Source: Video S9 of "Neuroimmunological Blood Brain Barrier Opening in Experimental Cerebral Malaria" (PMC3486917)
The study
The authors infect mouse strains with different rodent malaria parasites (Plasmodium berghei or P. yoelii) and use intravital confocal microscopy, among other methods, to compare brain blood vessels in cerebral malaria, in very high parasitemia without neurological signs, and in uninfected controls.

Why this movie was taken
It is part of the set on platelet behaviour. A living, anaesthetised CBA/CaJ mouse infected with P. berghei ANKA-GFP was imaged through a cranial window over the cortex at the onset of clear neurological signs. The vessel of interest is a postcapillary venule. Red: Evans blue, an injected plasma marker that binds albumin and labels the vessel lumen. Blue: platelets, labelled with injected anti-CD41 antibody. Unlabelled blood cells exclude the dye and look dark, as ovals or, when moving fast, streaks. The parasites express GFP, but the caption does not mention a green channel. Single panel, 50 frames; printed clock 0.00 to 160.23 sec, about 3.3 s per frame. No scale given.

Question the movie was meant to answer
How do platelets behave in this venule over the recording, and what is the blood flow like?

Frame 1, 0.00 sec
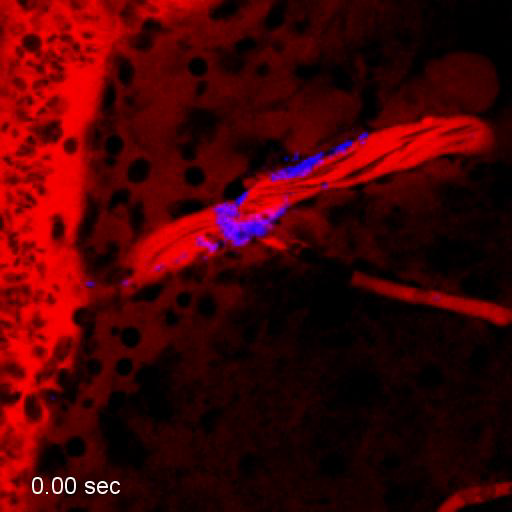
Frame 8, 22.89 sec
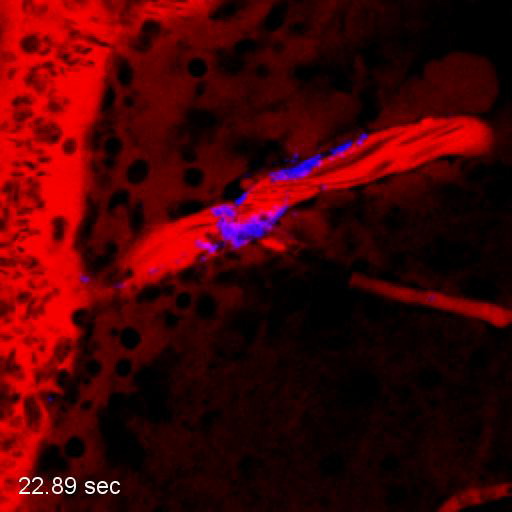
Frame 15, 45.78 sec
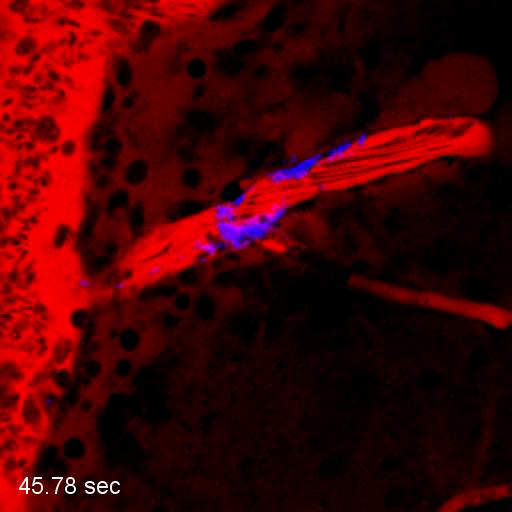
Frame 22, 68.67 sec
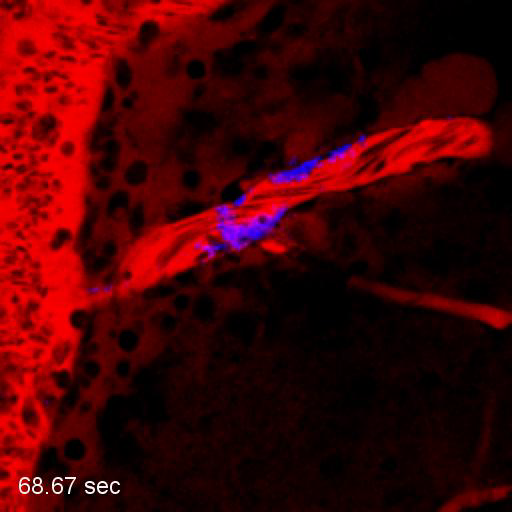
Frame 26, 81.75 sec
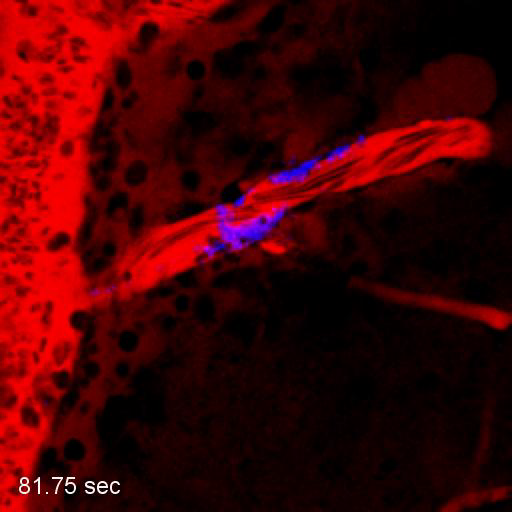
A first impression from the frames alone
The platelet patch may sit at the mouth of a tributary and block it. Frames: a short dye-filled stub abuts the patch on its wall side. It stays bright, shows no evident passing streaks, and changes from several fragments to one spot. A thin capillary runs roughly toward it and drops out of view before reaching it. Inference: the stub and capillary could be one tributary, with platelets lodged at its mouth, trapping plasma there while the main venule flows. The deposit could therefore occlude a branch even though the venule is patent. Continuity is not visible.

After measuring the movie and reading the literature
Still dye pocket beside platelets; blockage unproven
Beside a clump of stuck platelets on a brain venule in a mouse with cerebral malaria there is a small, bright, motionless pocket of dye, but nothing in the movie shows that it is a branch vessel or that the platelets block it.

First, the limit: no test that could prove a blocked tributary can be run on this movie, and the one link test available came out negative. The space between stub and capillary is black in 50 of 50 frames, and no route across it is brighter than ordinary tissue.

During experimental cerebral malaria, platelets stick to the wall of cortical venules. The first reader asked whether a large patch also plugs a small tributary, with a bright stub as trapped plasma and a distant capillary as the same vessel upstream.

The stub is real: 50 of 50 frames, beside the outer edge of the patch, as bright as venule plasma. No cell is seen crossing it: 0 of 50 frames, against a median of 21.5 of 50 in equal windows of the flowing venule, where only 2 of 112 windows are empty; inserted synthetic cells were recovered 200 of 200 times. That shows no visible cells, not stopped flow. The far capillary is nearly as quiet, but 2 of 10 windows did show an event.

The 'fragments to one spot' change was not confirmed. At threshold 150 it is one body in every frame; only small specks at a lower threshold vanish. Meanwhile the image shifts, the capillary fades by half and another venule segment brightens, so focus and tissue drift is the simplest cause.

What is it? A short optical section of a small side vessel or pocket is my best guess (about 0.45). A perivascular pool of leaked dye or a dye-laden cell is close behind (about 0.35): the paper's own Fig. 6C shows perivascular dye almost as bright as the lumen, and leakage surrounds this venule. A tributary plugged by the patch remains possible (about 0.15). Against it are the black gap, the imperfect alignment, and the fact that blocked vessels in Figs. 4 and S7B exclude the dye.

The broader idea is already in the source paper. Fig. 10A shows a branch with platelets and arrested cells and speaks of temporary obstruction; S10 shows the same. Fig. S7B shows platelets in an occluded side vessel. Fig. 10B, the same field as this movie, marks only platelets, and the caption says flow is preserved. A later paper from the group observed no complete occlusion. What is left is one ambiguous spot. A z-stack with line scans in stub and capillary would settle it.

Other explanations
1. Perivascular pocket of leaked Evans blue, or a dye-laden perivascular cell: about 0.35 (raised after opening Fig. 6). For: outside the platelet-lined wall; strong leakage with dark cells all around; Fig. 6C perivascular peaks and Fig. S8A perivascular dye; the group later saw CD11b+ macrophages in this space; explains why nothing moves. Against: about 2.5 times as bright as the haze beside it; smooth edge.
2. Tributary blocked at its mouth by platelets, stub and capillary one vessel: about 0.15. For: rough alignment, 0 of 50 events in the stub, few in the capillary, S10 precedent. Against: black gap in 50 of 50 frames; extension misses by about 18 px; blocked vessels in Fig. 4 and Fig. S7B exclude dye whereas stub and capillary are bright, so a block would have to be recent or partial; 2 of 10 capillary windows do show one event. The stub tail points 1-2 px up rather than down in 45 of 50 frames, too small a shift to weigh much.
3. Pure focus artefact: about 0.05. Explains the shape change and fading, not the stub's existence.

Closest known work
Nearest: PMC3486917 (source, opened). Same: platelets with obstruction of a side vessel beside a larger flowing vessel (Fig. 10A, S7B). Differs: the S9 stub is unmentioned. Left as new: only this one ambiguous spot. PMC4256476 (opened, passages): same group; platelet clusters on P-selectin patches of PCV, reduced functional lumen; complete occlusion of PCV or other microvessels was not observed during ECM, which speaks against the blocked-tributary reading. PMC4222339 (opened, passages): leukocyte arrest restricts venous outflow while flow continues; no platelet-blocked tributary in the passages read. PMC3118350 (not opened; abstract opening): leukocyte and platelet accumulation cause vascular occlusion in murine CM. Other searches gave nothing closer.

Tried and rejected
Venule and disc regions in a check were misplaced (venule mean 58.9) and were remeasured in a check. Global registration disagreed with local stub drift, so the stub was followed by its own centroid. The capillary-end threshold moved from about 350 to 377 px as it faded: fading, not retraction. Blue in the capillary: only sparse maxima of 43-80 in a few frames, no stable deposit. My first argument that lumen-like brightness favours a vessel was weakened by Fig. 6C. My first statement that the stub tail 'leads elsewhere' rested on 1-2 px and is now given little weight. A fixed-pixel check for dark spots in the stub core was too affected by the core edge to use. The Fig. 10 scale bar was not used for sizes.

